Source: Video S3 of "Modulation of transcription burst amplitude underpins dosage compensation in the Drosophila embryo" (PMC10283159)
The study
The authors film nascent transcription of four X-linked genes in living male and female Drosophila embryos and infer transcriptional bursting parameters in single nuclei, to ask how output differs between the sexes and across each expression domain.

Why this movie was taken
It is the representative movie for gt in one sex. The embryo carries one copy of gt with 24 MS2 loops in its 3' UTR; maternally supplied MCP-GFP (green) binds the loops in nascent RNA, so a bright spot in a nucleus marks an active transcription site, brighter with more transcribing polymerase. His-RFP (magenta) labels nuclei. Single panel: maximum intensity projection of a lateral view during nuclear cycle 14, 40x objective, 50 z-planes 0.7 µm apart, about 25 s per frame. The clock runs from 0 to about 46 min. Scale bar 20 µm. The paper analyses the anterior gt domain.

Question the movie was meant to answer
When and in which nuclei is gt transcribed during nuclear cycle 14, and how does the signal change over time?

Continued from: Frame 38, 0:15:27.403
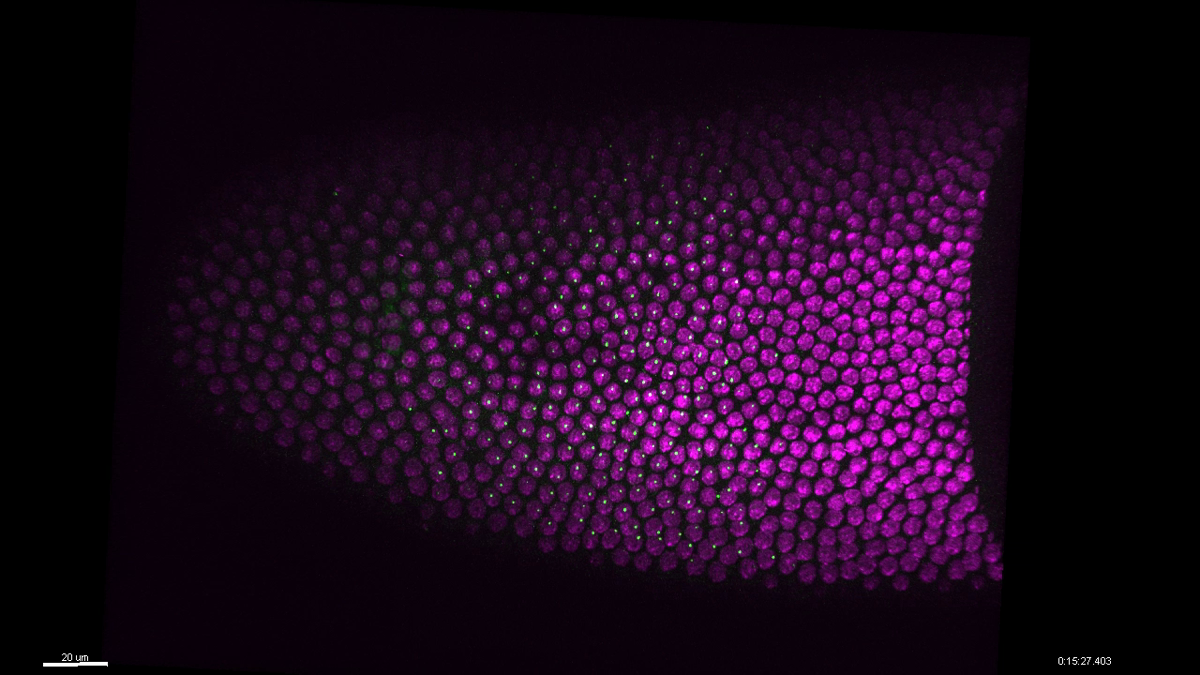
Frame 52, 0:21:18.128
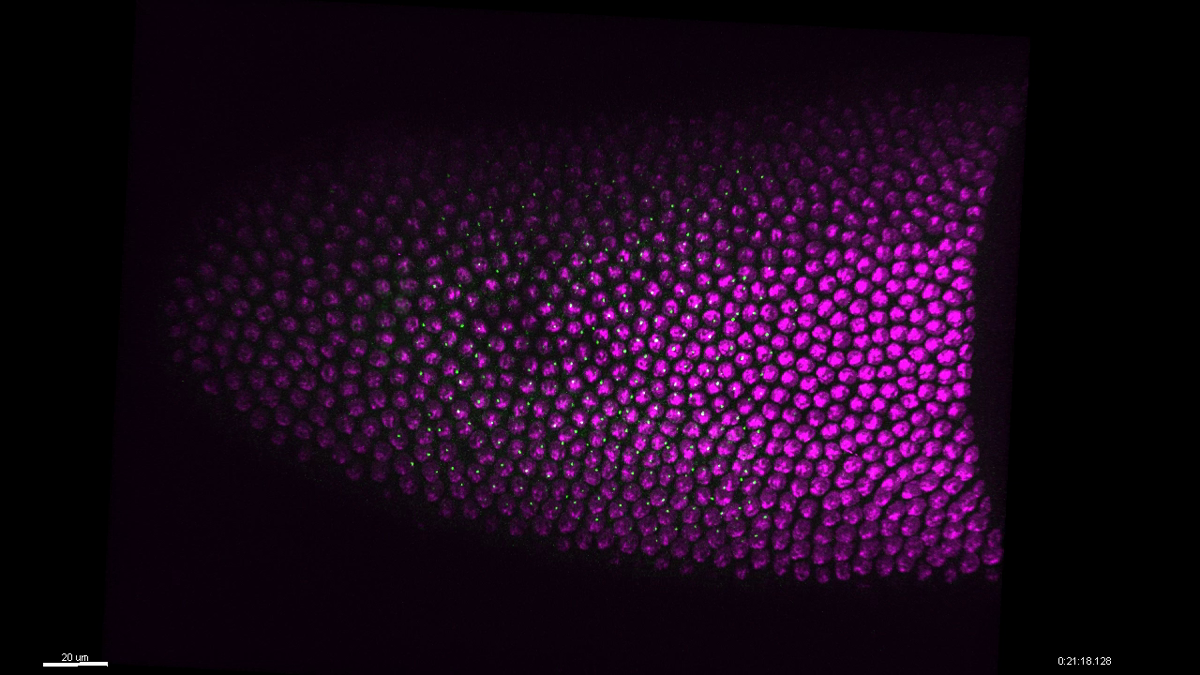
The embryo brings gt transcription to its fullest extent and holds it in a stable domain. The posterior part of the band keeps almost every spot, and its edge stays on the same row or so of nuclei, while the anterior margin fills in: clear MCP-GFP spots there rise from about 10 to 26, extending the active zone one or two rows toward the tip. These late nuclei left mitosis early, so something other than cell-cycle timing, perhaps slow relief of repression, delays them. Spots dim only modestly, by about a tenth to a fifth, with no loss of active nuclei. Steady activators, probably including Bicoid, could keep nuclei bursting while flanking repressors hold the edges.

A fine MCP-GFP grain also builds up between nuclei within the band and not outside it. It is probably released MS2-tagged mRNA accumulating in the cytoplasm; in other work MS2 labelling shows cytoplasmic mRNAs in this embryo [PMC8077512].

Meanwhile the nuclei remodel their chromatin. The even, grainy His-RFP texture gives way to dense bright patches beside dimmer regions. In other work, pericentromeric heterochromatin rich in HP1 clusters at about this stage [PMC8116211]; these patches probably reflect that. Nuclear profiles also narrow, consistent with early apical–basal elongation during cellularization, although no membrane marker shows the furrows.

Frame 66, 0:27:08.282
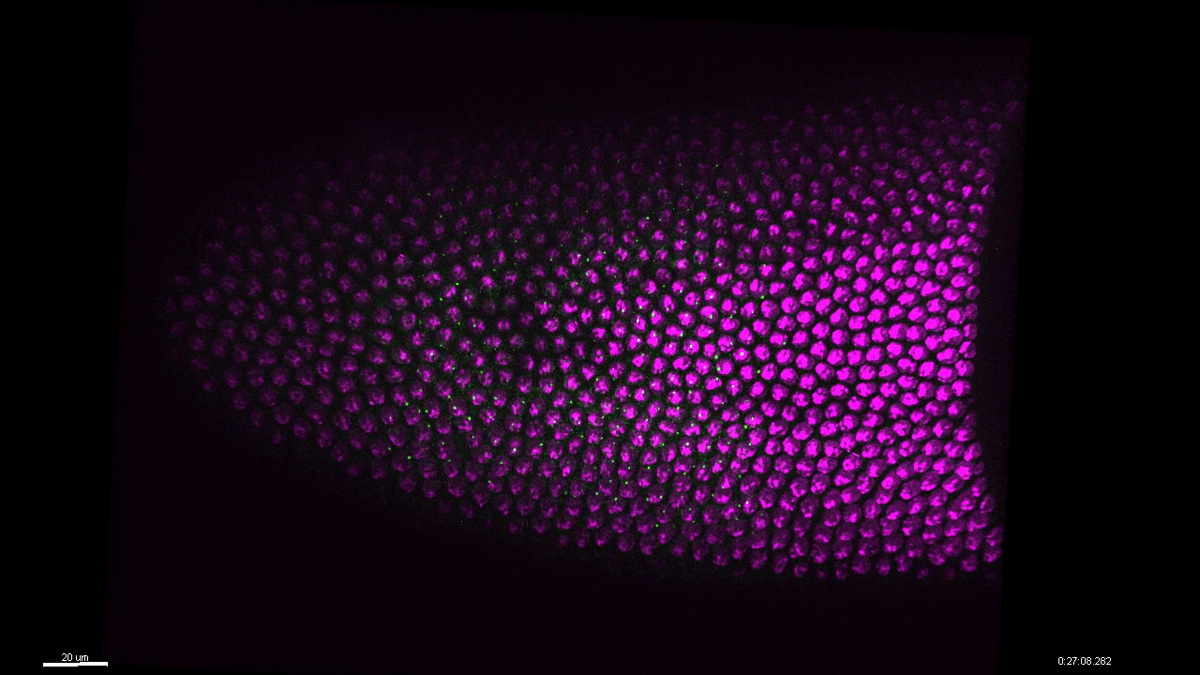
The embryo starts to turn gt down, first and most strongly in the middle of its anterior domain. Clear MCP-GFP spots there fall by about half, from some 53 to 28, while those in the posterior part fall by about 30% and those at the anterior margin hardly change in number. The loss in the middle is plain along both flanks, where nuclei are well imaged, and the silent region's background barely dims, so uniform bleaching cannot explain it. Remaining spots are also weaker, suggesting fewer polymerases per gene as well as fewer bursting nuclei. The outer edges hold, so this is not a retreating boundary; local repression by other patterning factors, perhaps gap-gene cross-repression, could act within the domain.

The MCP-GFP grain between nuclei keeps building up across the band even as the spots weaken, as expected if released MS2-tagged mRNA is still made faster than it is lost, though single molecules cannot be confirmed here.

His-RFP shows more irregular, patchy chromatin with profiles no wider than before. This fits continued chromatin reorganization and cellularization. With no condensation some 22 minutes after anaphase, the nuclei remain in the long cycle 14 interphase.

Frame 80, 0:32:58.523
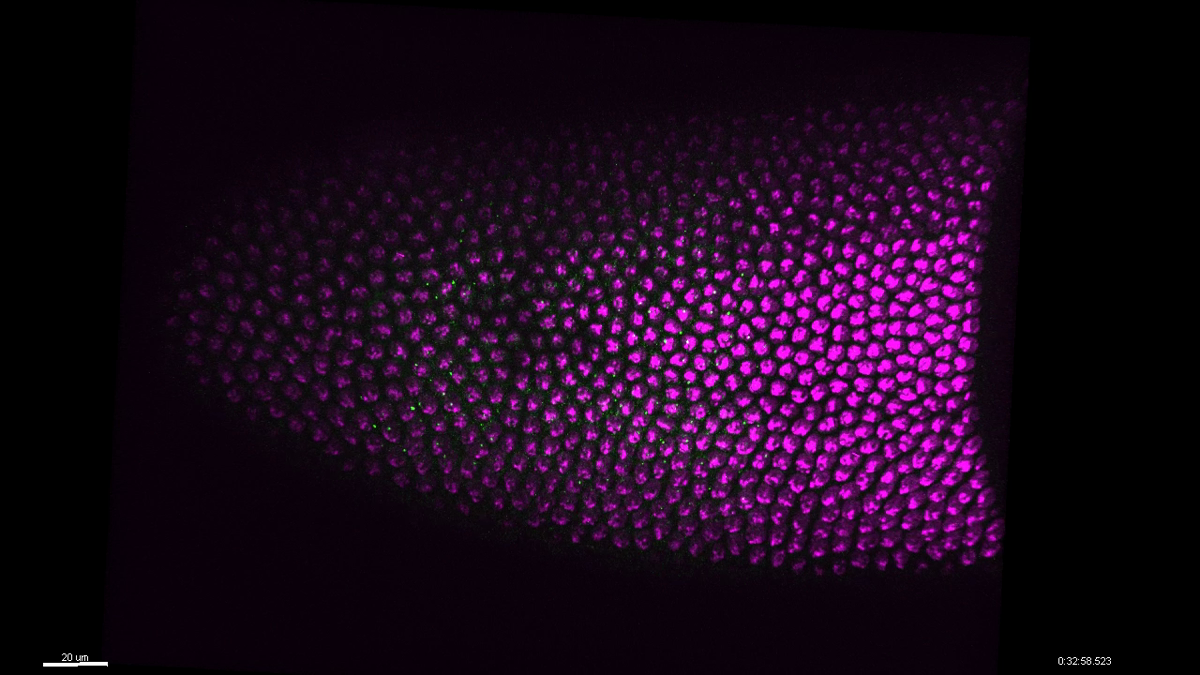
The embryo splits its gt domain by nearly silencing the middle. Clear MCP-GFP spots there drop from about 28 to 11 and most of those left are faint, while the anterior margin keeps about 25. The posterior part dims too, losing over 40% of its clear spots, but some 70 remain up to the former edge, so it is thinning rather than retreating. Active nuclei thus fall into an anterior and a posterior group. The gap runs across both flanks as well as the poorly imaged central patch, and the same nuclei had bright spots ten minutes earlier, so it reflects lost transcription rather than poor imaging. Uniform bleaching cannot explain a loss this local.

In other work the anterior gt domain resolves into stripes during cycle 14, and this is probably its onset in transcription. Repression by other patterning factors is a likely cause, but no repressor is imaged here.

MCP-GFP grain still lies between nuclei across the whole band, including the middle, as expected if released mRNA outlasts its synthesis there. His-RFP patches become more sharply lobed, consistent with continued heterochromatin clustering in interphase.

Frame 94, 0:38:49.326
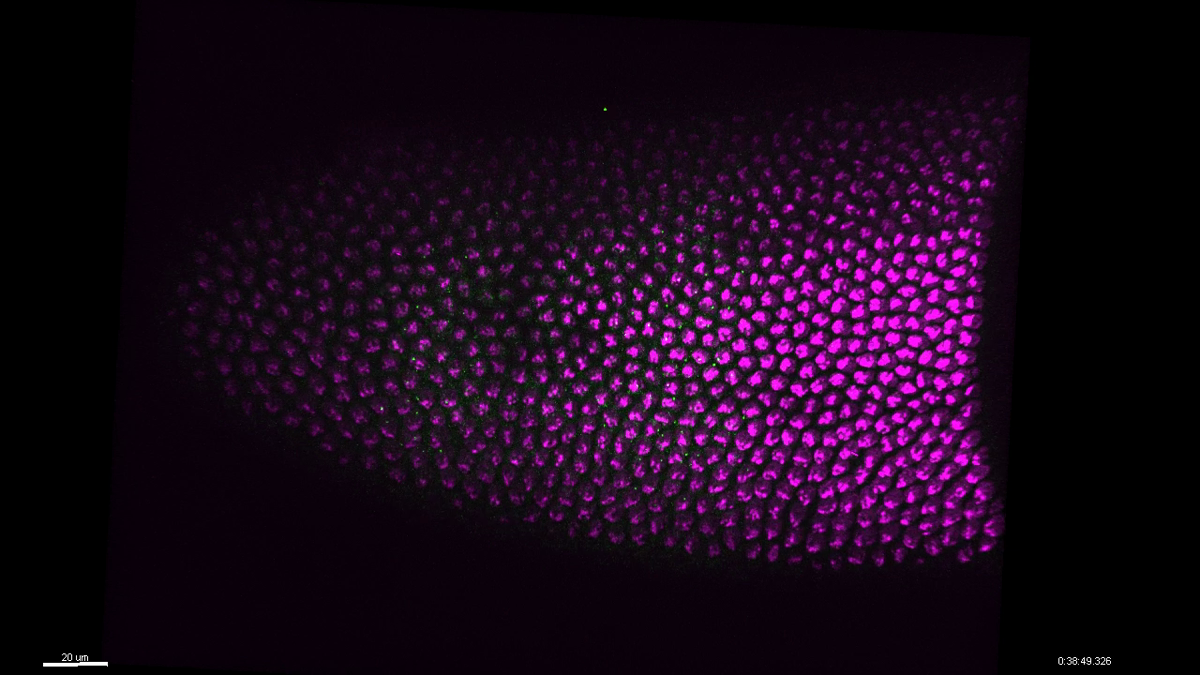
The embryo completes the gap in gt transcription and weakens both groups beside it. In the middle of the domain only one or two clear MCP-GFP spots remain. At the anterior margin they fall from about 25 to 14, and many of the bright ones fade. The posterior group declines least, from about 72 to 57, with spots that flicker from frame to frame up to an edge that holds to within a row or so.

The MCP-GFP grain between nuclei now separates in the same way. It fades in the middle along both flanks but stays strong in the posterior zone and persists in a weaker anterior one. If it is released mRNA, the embryo is losing message where transcription stopped first, so turnover within minutes, together with continued synthesis on either side, converts a broad band into two stripes. Local repression by other patterning factors is a probable cause. Part of the fall in spot brightness could come from bleaching or deeper loci, but these would not carve out the middle.

His-RFP patches stay lobed and nuclei do not condense, so the embryo remains in cycle 14 interphase, about 33 min after anaphase.

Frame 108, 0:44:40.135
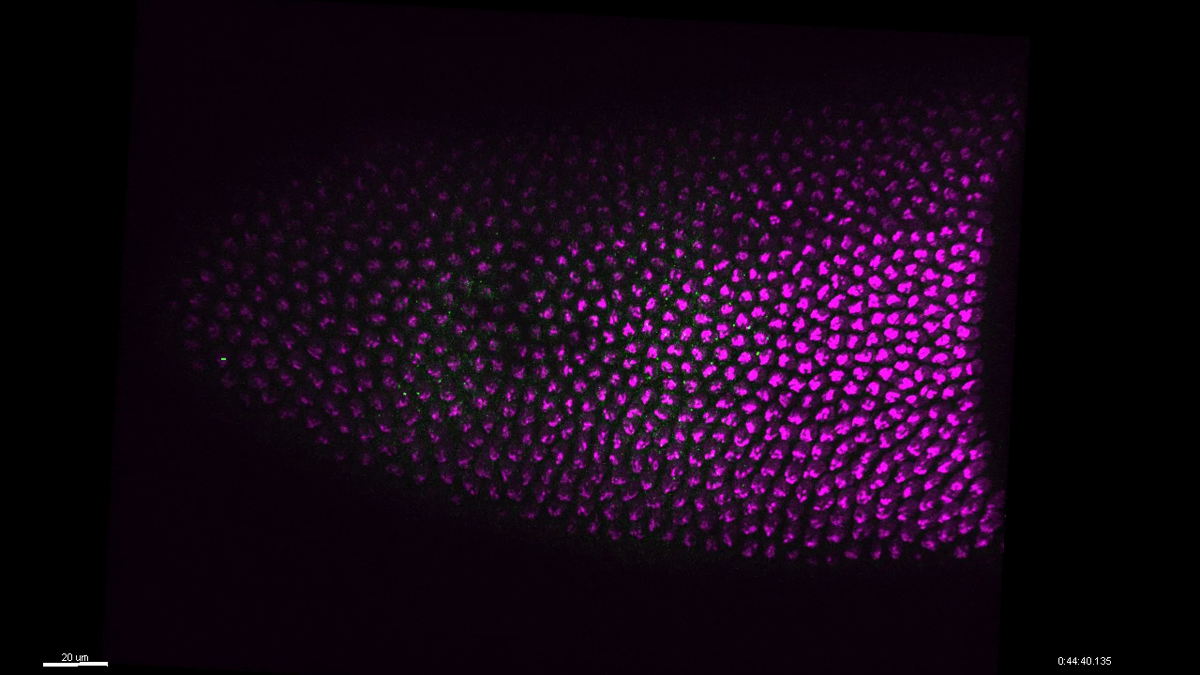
The embryo continues gt transcription at a low, slowly falling level in two groups of nuclei. The posterior group drops from about 57 clear MCP-GFP spots to about 40, increasingly near the domain's posterior edge, and the anterior margin keeps about 11, while the middle stays silent. Individual spots come and go between frames, as expected of intermittent bursting. The posterior edge barely moves, so fewer nuclei are bursting within a fixed domain, probably as repression outweighs activation, although slight bleaching and deeper loci may add to the decline.

MCP-GFP grain remains in two zones separated by a gap that is now clear along both flanks, where nuclei are well imaged. The posterior zone has lost its anterior part and is narrower, yet still bright. This fits released mRNA outlasting its synthesis and supports resolution of the broad gt band into two stripes.

His-RFP stays concentrated in compact, lobed patches. Where the surface curves away, nuclei seen obliquely look elongated, consistent with continued cellularization. No nucleus condenses, and no furrow or tissue folding marks gastrulation in this view.

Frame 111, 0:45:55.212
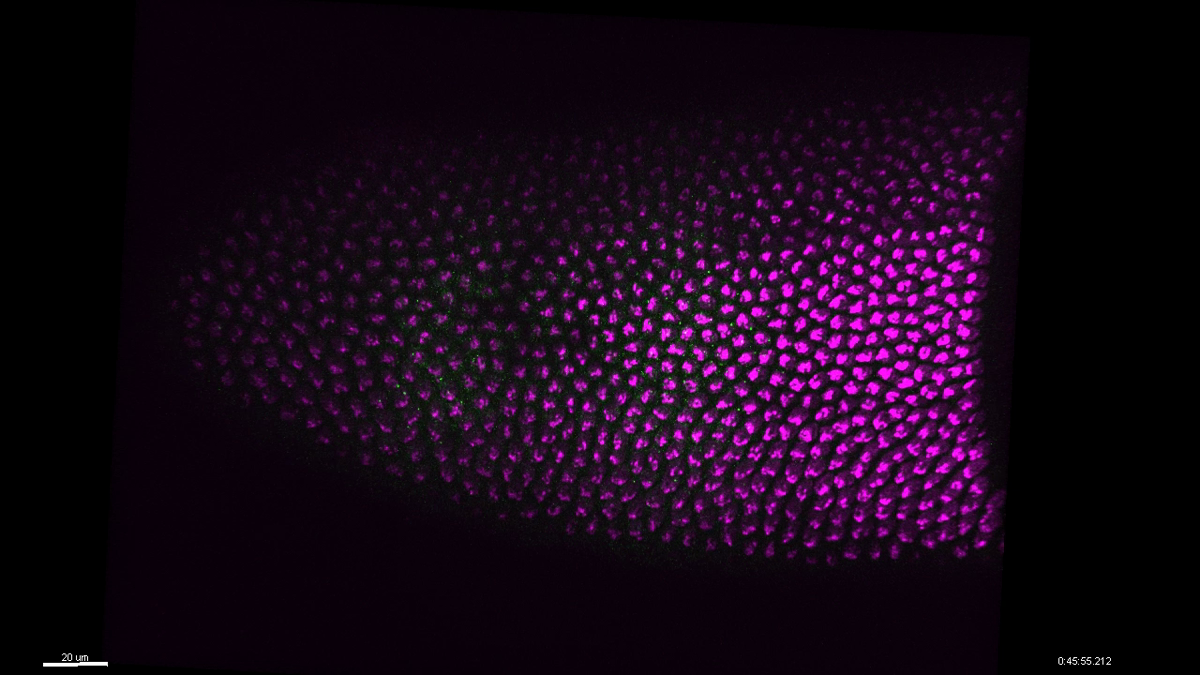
The embryo ends the movie with gt weakly active rather than off, and little changes over these 75 s. About 40 nuclei in the posterior group still carry clear MCP-GFP spots, with the brightest near the posterior edge, and about ten persist at the anterior margin; the middle is silent. Which posterior spots are bright changes from frame to frame, suggesting that these loci still initiate transcription intermittently. The posterior edge stays put, again pointing to low output within a fixed domain.

MCP-GFP grain keeps its two zones, the posterior one stronger, with a gap that extends onto both flanks. This is consistent with released mRNA marking two gt stripes.

His-RFP patches stay compact and lobed without mitotic condensation, and no tissue folding is visible about 40 min after anaphase. The embryo therefore remains in cycle 14 interphase, probably late cellularization. This single embryo shows gt's timing and pattern, but cannot show whether its dosage is compensated.

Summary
The Drosophila embryo patterns nuclei in a shared cytoplasm. Position determines which nuclei transcribe gt, while the cell cycle determines when they can. Late in cycle 13, gt is already active in a broad anterior band (0:00). Mitosis 13 sweeps mainly from the anterior tip, with central nuclei last. MCP-GFP spots vanish as chromosomes condense, from about 110 bright ones at 2:05 to a handful by 3:45. Anaphase runs from about 3:45 to 5:50, and daughter nuclei re-expand by 9:36, probably as Cdk1 activity falls and nuclear import resumes.

Transcription restarts at 10:51, and by 14:37 about 220 spots fill the anterior band, leaving the tip and posterior silent. The anterior margin fills in until about 20 min. From other work, Bicoid activates gt and other patterning factors limit it. From 21 min the middle of the band shuts down first and is nearly silent by 33 min; the posterior part and then the anterior margin weaken but keep flickering to 45:55. The posterior edge barely moves. Grain that is probably released mRNA builds up across the band, then clears from the middle, leaving two zones. Meanwhile chromatin becomes patchy and nuclear profiles narrow, consistent with cellularization, without visible gastrulation.

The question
The movie answers this well for onset, domain and broad time course. In cycle 14, gt is transcribed in a broad anterior band that excludes the tip and posterior nuclei in view. The 9:36 frame shows almost no spots; 10:51–15:27 shows the restart and the filled domain, and 21:18 its fullest extent. Frames from 27:08 to 38:49 show the middle switching off between two groups that stay weakly active to the end. The gap appears on both well-imaged flanks while silent-region background changes little, so bleaching or poor imaging does not explain it. Absolute output late in the movie is less certain, because slight bleaching and deeper loci could dim spots; single-nucleus bursting needs tracked traces. With one embryo of inferred sex, dosage compensation cannot be judged.

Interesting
1. Anaphase crosses the anterior half at about 2 µm/s, then most remaining nuclei split within 25 s (5:00–5:25). Earlier work describes mitotic fronts with a well-defined speed in each cycle, matching at metaphase and anaphase [PMC3813724], so a shift to near-synchrony is notable. The pattern is clear; a change in how Cdk1 inactivation spreads is a guess. A live Cdk1 sensor, with and without reduced Chk1 or APC/C activity, could test it.

2. Anterior nuclei look decondensed by about 8 min, but the first gt spots return only at 10:51, and the anterior margin of the band is among the last to fill. Activator import, polymerase recruitment or slow relief of repression may limit restart. I am fairly sure of the lag, though weak early spots could be missed. Imaging Bicoid and RNA polymerase II alongside 5′ MS2 loops would separate initiation from elongation.

3. The middle of the domain loses its spots from about 21 min, and the grain between nuclei clears there several minutes later, by 38:49–45:55. If the grain is released mRNA, two stripes arise by local shut-off plus message turnover. Confidence is high for the spots and moderate for the grain. Single-molecule FISH for gt and MS2 in staged embryos, with MCP-GFP-only controls, would test it, and imaging candidate repressors with gt transcription could find the cause.

